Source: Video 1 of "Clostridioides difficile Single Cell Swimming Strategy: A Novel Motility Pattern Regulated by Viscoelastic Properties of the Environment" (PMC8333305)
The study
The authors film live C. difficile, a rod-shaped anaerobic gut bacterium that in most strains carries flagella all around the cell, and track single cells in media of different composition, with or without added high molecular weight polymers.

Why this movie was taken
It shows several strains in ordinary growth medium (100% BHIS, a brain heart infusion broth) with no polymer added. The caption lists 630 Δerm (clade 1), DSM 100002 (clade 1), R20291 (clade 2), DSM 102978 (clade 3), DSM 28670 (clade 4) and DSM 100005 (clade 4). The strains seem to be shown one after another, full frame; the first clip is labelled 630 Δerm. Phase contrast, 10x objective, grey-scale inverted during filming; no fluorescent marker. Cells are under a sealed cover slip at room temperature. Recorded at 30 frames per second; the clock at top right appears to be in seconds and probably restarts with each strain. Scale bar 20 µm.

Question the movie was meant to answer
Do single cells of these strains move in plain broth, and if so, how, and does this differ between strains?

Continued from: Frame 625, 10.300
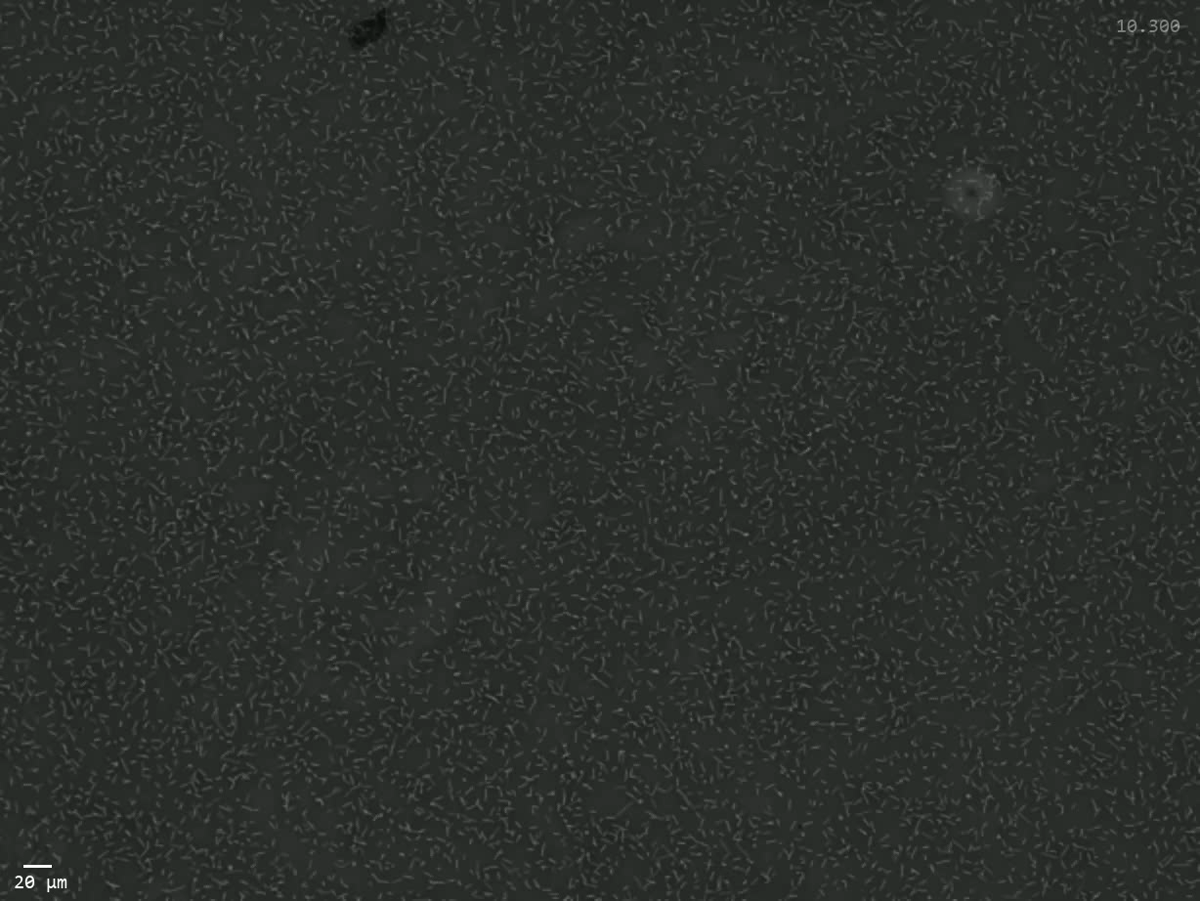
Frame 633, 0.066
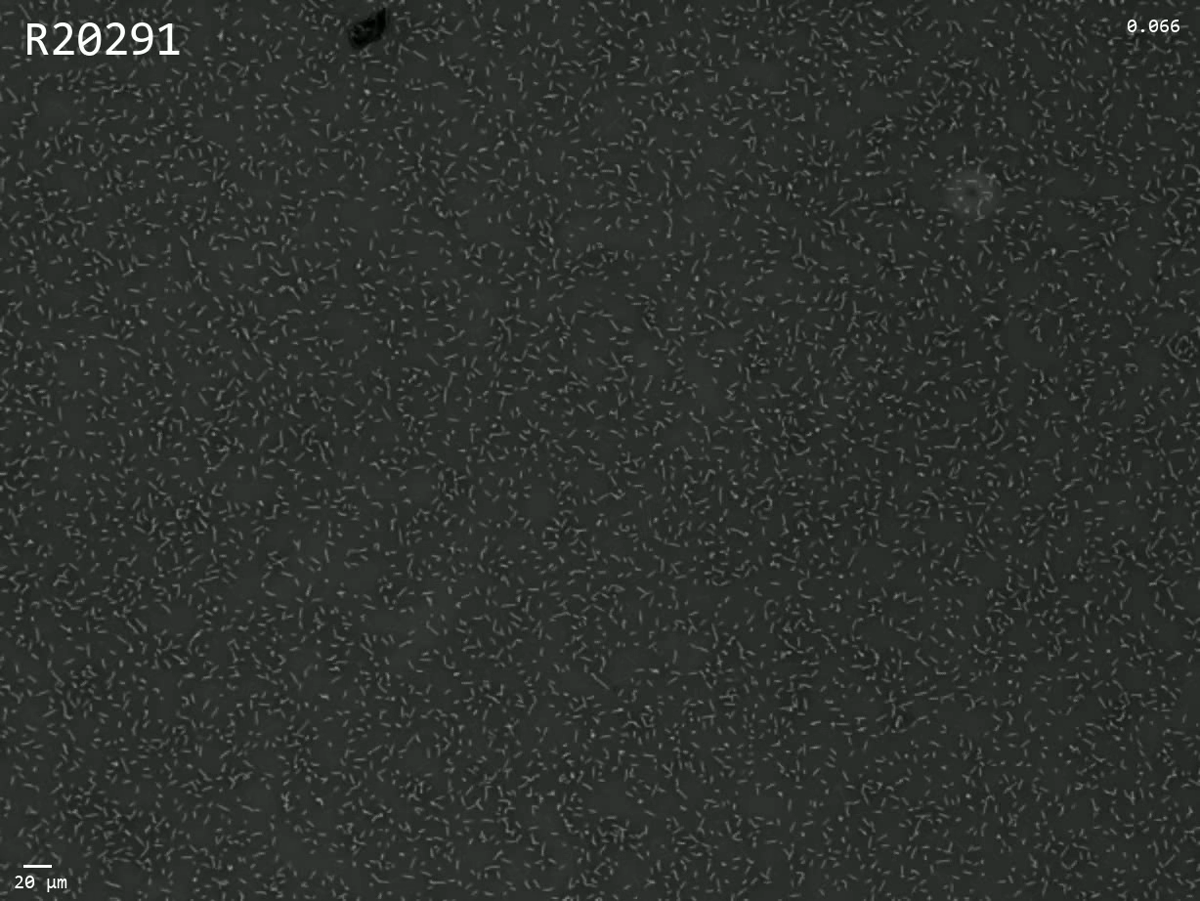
R20291, a clade 2 strain, is now confirmed by the label as the third population, and its cells have done nothing visible yet. Recognisable local groups keep their places as the dissolve finishes, but the restarted clock has reached only 0.066 seconds, in which even a cell at 10 µm/s would move less than a micrometre, so motility remains untested.

My description of these cells as especially slim, and part of the crowding I saw, drew on a blended image that still held the fading DSM 100002 cells. R20291 alone still forms a dense population of mostly short, separate rods, plus some longer bent or paired ones. Compact bright points among them are probably rods tilted toward end-on, which would suggest that some float free of the glass. In the next seconds, tilting could mimic shortening or turning, so only a path crossing many neighbours would show flagellar thrust.

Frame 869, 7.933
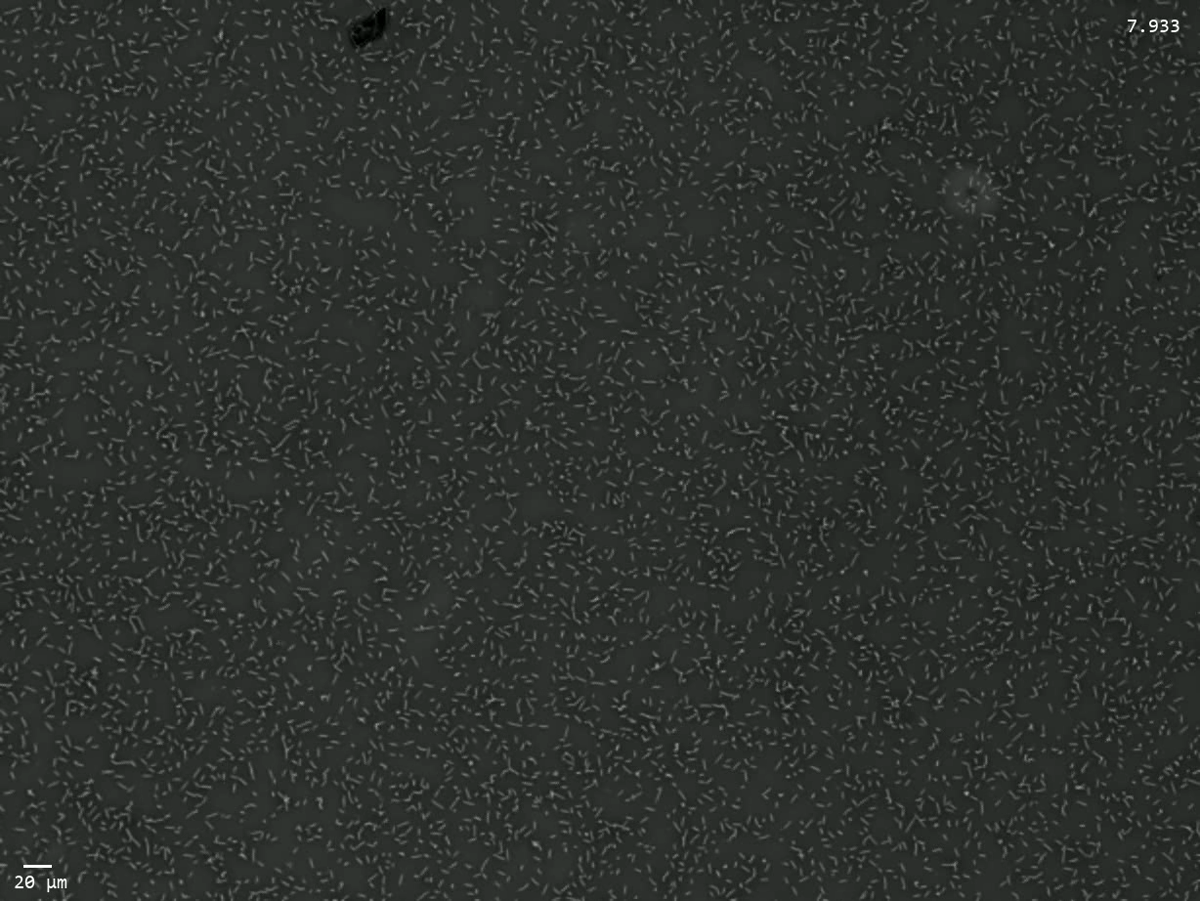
R20291 cells spin in place rather than travel: over nearly eight seconds many short rods keep turning in one sense while the population goes nowhere. About a quarter of the well-resolved rods turn through more than half a revolution and about a tenth through a full one or more, the fastest at over 100 degrees per second. Thermal motion reverses at random and should turn even rods this short by only about 80 degrees, so flagellar motors are almost certainly working in these cells. Three quarters of the strong turners rotate the same way, perhaps because flagella turning in one sense beside the glass push the body consistently sideways. That is a guess.

Translation stays close to thermal. Rods typically shift by 2 to 3 µm, a large part of the distance to a neighbour, while crowded patches and cell-poor gaps keep their places, and hardly any cell is fixed to the glass. Unlike absent flagella or idle motors, rotation without headway suggests flagella that fail to push the cell along. A few individual swimmers could hide in the crowd, but a motile majority could not.

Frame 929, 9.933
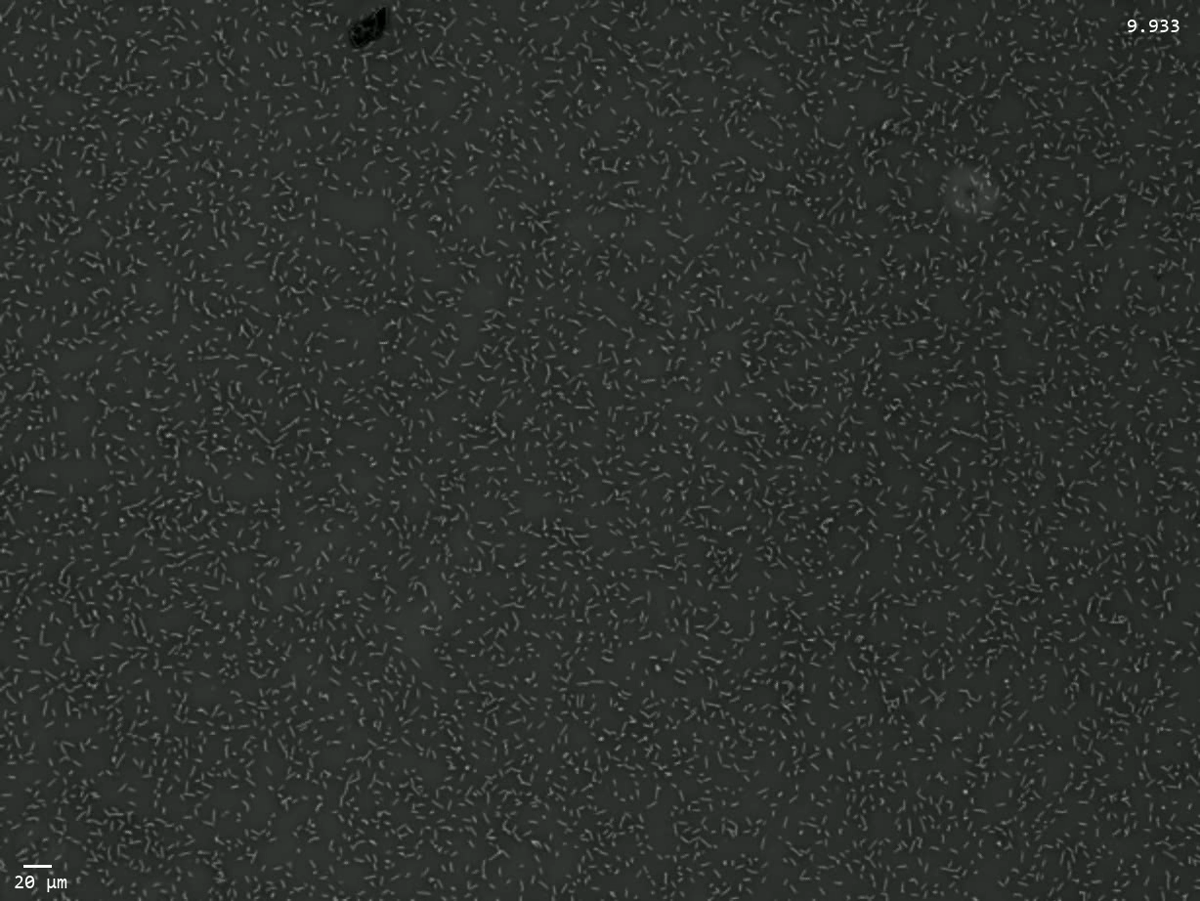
R20291 keeps turning without making headway. Over these two seconds its short rods typically shift by about 1 to 2 µm, while the crowded patches and cell-poor gaps around them persist. No cell can be recognised crossing many neighbours, and the population barely drifts.

Some rods appear to shorten to bright points or lengthen again, probably by tilting out of the focal plane. That supports these cells floating free, so attachment to glass is a poor explanation for their lack of travel. Thermal turning by tens of degrees within two seconds is expected for rods this short, but about one well-resolved rod in 27 goes through more than half a revolution, which again points to flagellar torque in part of the population.

Closer sampling makes a large swimming fraction still less likely. It does not exclude a few swimmers: at 10 µm/s a cell would move nearly the distance to its neighbour between samples and could be mistaken for another rod. Some of these cells therefore spin their flagella without useful grip. Those that only jiggle may lack flagella, as the DNA switch would allow.

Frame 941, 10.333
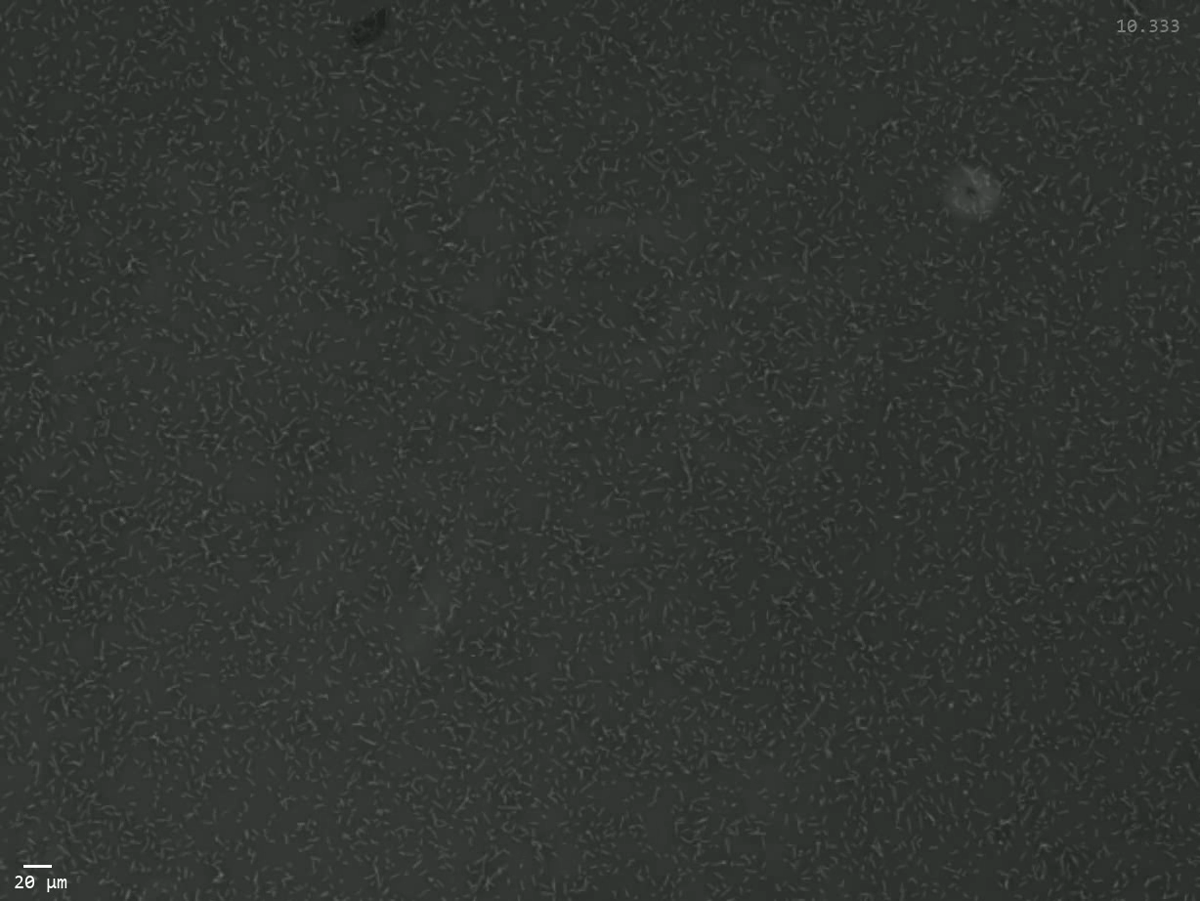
R20291 leaves the movie without any recognisable run. In its last clear moments the rods keep their local arrangement, but that fraction of a second is too short to add much to the earlier evidence. Its cells then fade where they lie as another population appears among them, so the apparent loss and rearrangement of rods is a dissolve between clips, not lysis, settling or movement. By caption order the newcomers are probably DSM 102978, clade 3, but their length, density and motility cannot be judged from this blend.

Three strains from two clades have now failed to show sustained travel, though each contains rods that turn persistently. In other work, clade 5 strains are non-motile and have lost many genes for building flagella (PMC11898703), but no clade 5 strain is on this list. Loss or silence of flagella is therefore a poor general explanation, and poor grip in thin broth a better one, though this is inference. A clearly swimming clade 3 population would argue against plain broth being a general barrier.

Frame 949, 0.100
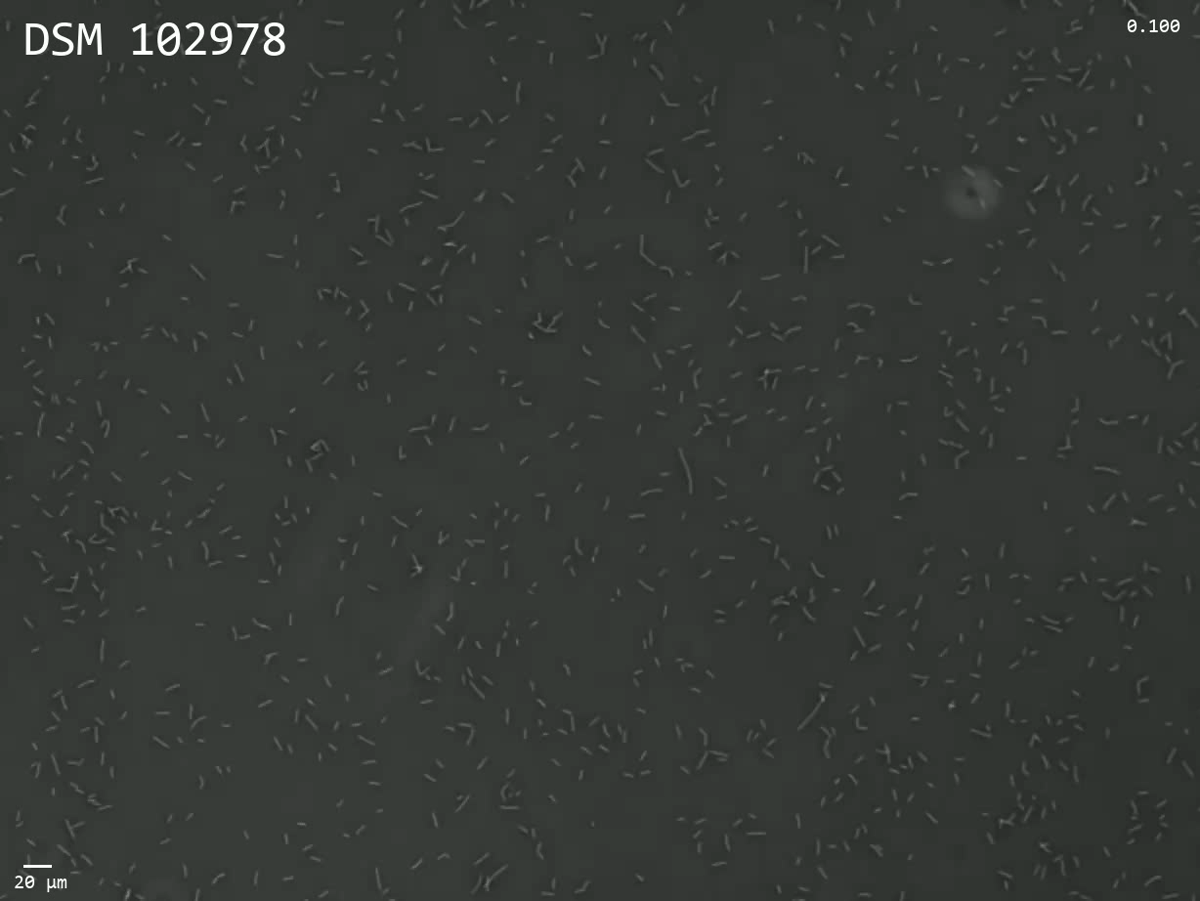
DSM 102978, a clade 3 strain, is confirmed by its label as the fourth population, and its cells have not visibly moved yet. Recognisable rods, V-shaped pairs and small groups keep their places and angles as the clip opens, but the clock has reached only 0.100 seconds, when even a cell at 10 µm/s would have moved about 1 µm. Motility is therefore untested.

Most cells are separate rods, roughly 4 to 5 µm long. The V-shaped pairs are probably daughters still joined after division, and a few objects up to nearly 20 µm long are probably chains, touching rods or cells that have elongated without separating. This population is much sparser than R20291, which probably reflects culture growth or loading rather than the thinning of one population.

The spacing makes for a stronger test: with nearest neighbours typically about 7 µm apart, a sustained swimmer should pass several of them within seconds and be hard to mistake for another cell. The long rods, which diffuse and turn slowly, can serve as landmarks.

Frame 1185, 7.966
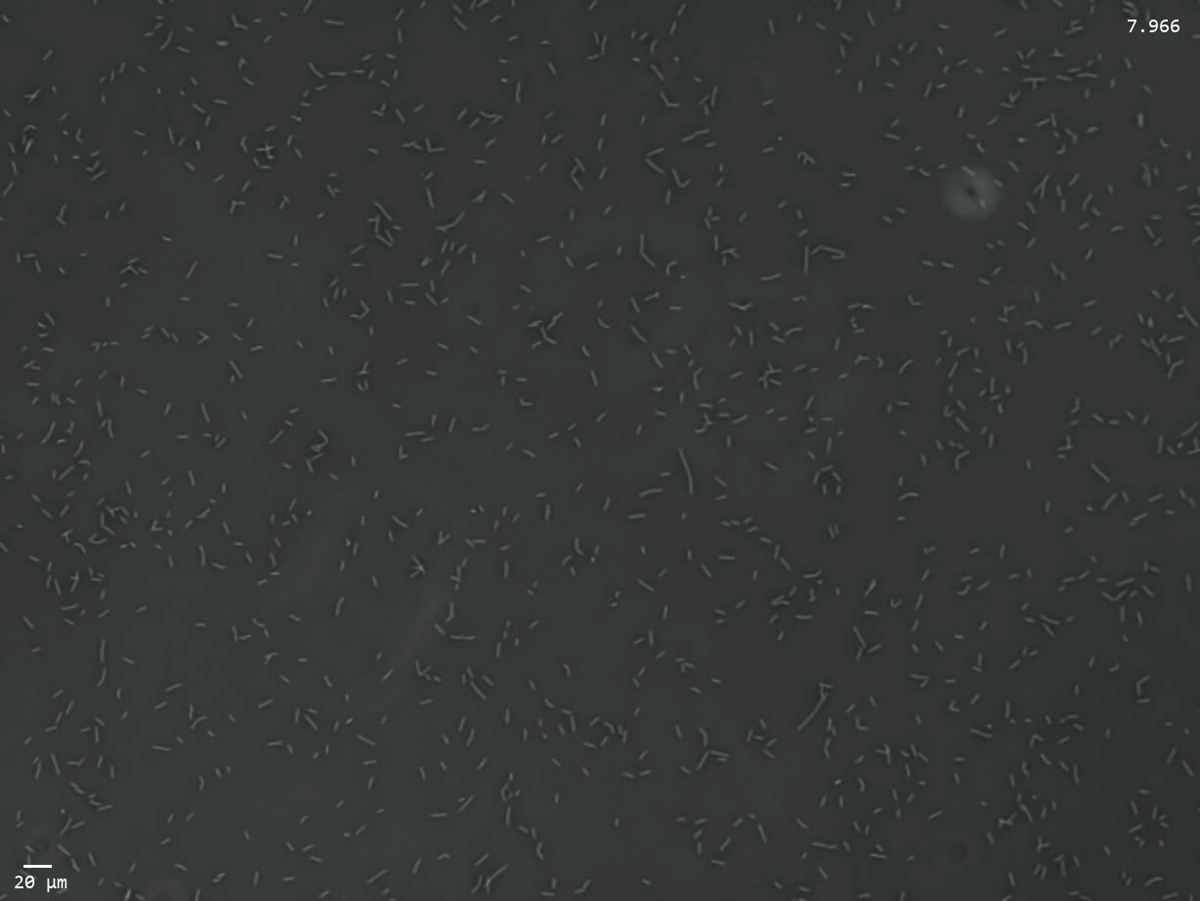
DSM 102978 gives the clearest sign so far that flagella turn without carrying the cell: over nearly eight seconds many loose rods rotate steadily on the spot, the fastest at more than 100 degrees per second and through over two revolutions. More than a quarter of the well-resolved loose rods go beyond half a turn, whereas thermal motion should turn them about 60 degrees with frequent reversals. Both senses occur, one almost twice as often, and stationary neighbours rule out a swirling flow. Torque from working flagella is the likely cause.

These rods do not run. Their centres typically shift by about 2 µm, close to thermal diffusion, and even the few that move 8 µm or so wander at about 1 µm/s. Nor is everything loose: about three fifths of the cells, short and long alike, hold position to within a few tenths of a micrometre and are probably attached to the glass. They cannot test swimming. The long landmark rods belong mostly to this group, so their stillness does not show weak motors. One small cluster loosens but stays together, as contact or weak adhesion would allow. A third clade now shows rotation without travel.

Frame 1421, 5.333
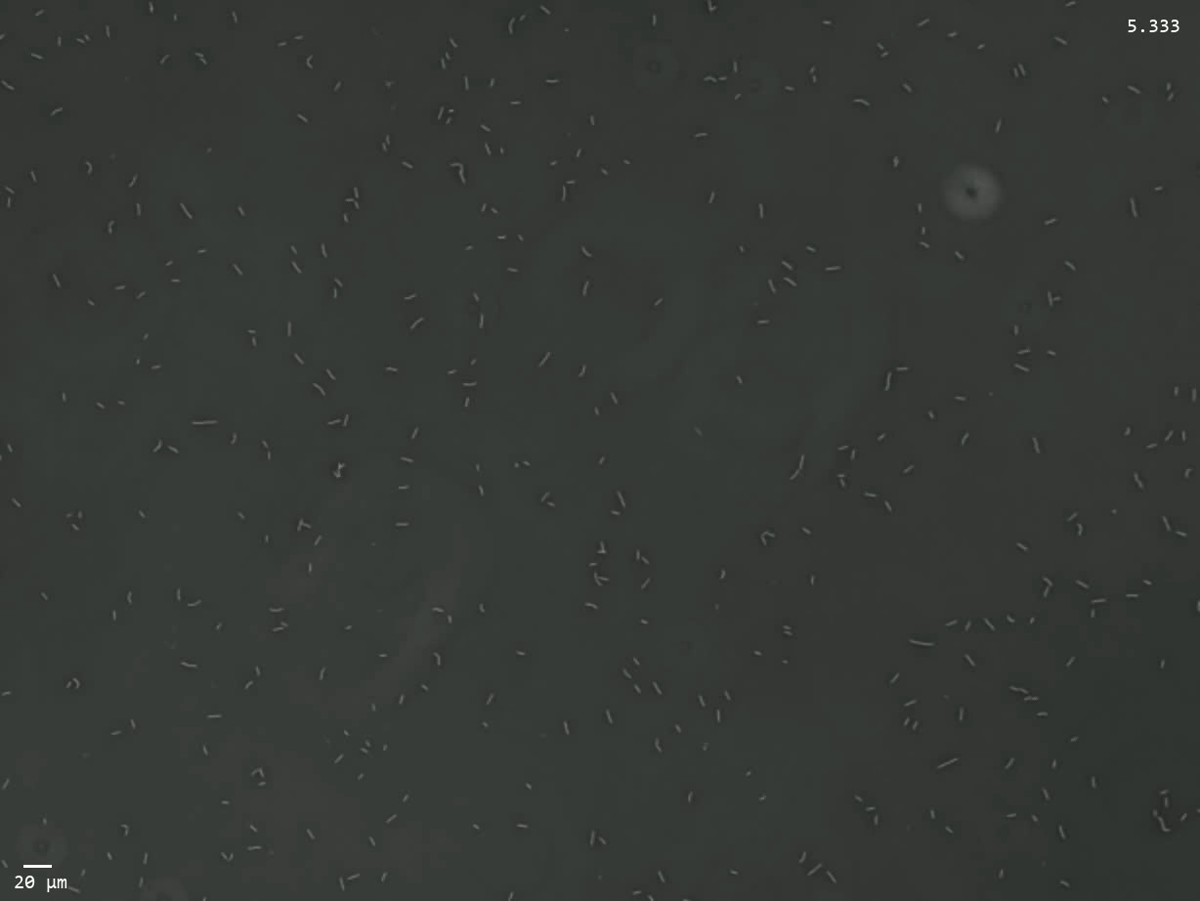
DSM 102978 showed no recognisable run up to its last clear moment, and DSM 28670, a clade 4 strain confirmed by its label, now repeats the pattern. About three fifths of its rods sit motionless and are probably attached to the glass. The loose ones shift by 1 to 3 µm over about five seconds without travelling. Low density makes this the clearest test so far: with nearest neighbours typically 9 µm apart, almost every cell can be followed, whereas a cell holding 10 µm/s would cover about 50 µm.

Some loose rods turn more than thermal motion allows. Typical turning is about 50 degrees, as expected for rods of roughly 4 µm, but a few pass through a whole revolution in a largely constant sense, which suggests torque from working flagella. Crowding is an unlikely general explanation for the lack of travel, since these well-separated cells still make no headway.

Five strains from four clades now share this behaviour, so a common condition is the likelier cause. Persistent turning makes wholly idle motors improbable and favours poor flagellar grip in thin broth, although weakened motors are not excluded. Adding polymer should help: runs restored there would implicate the fluid.

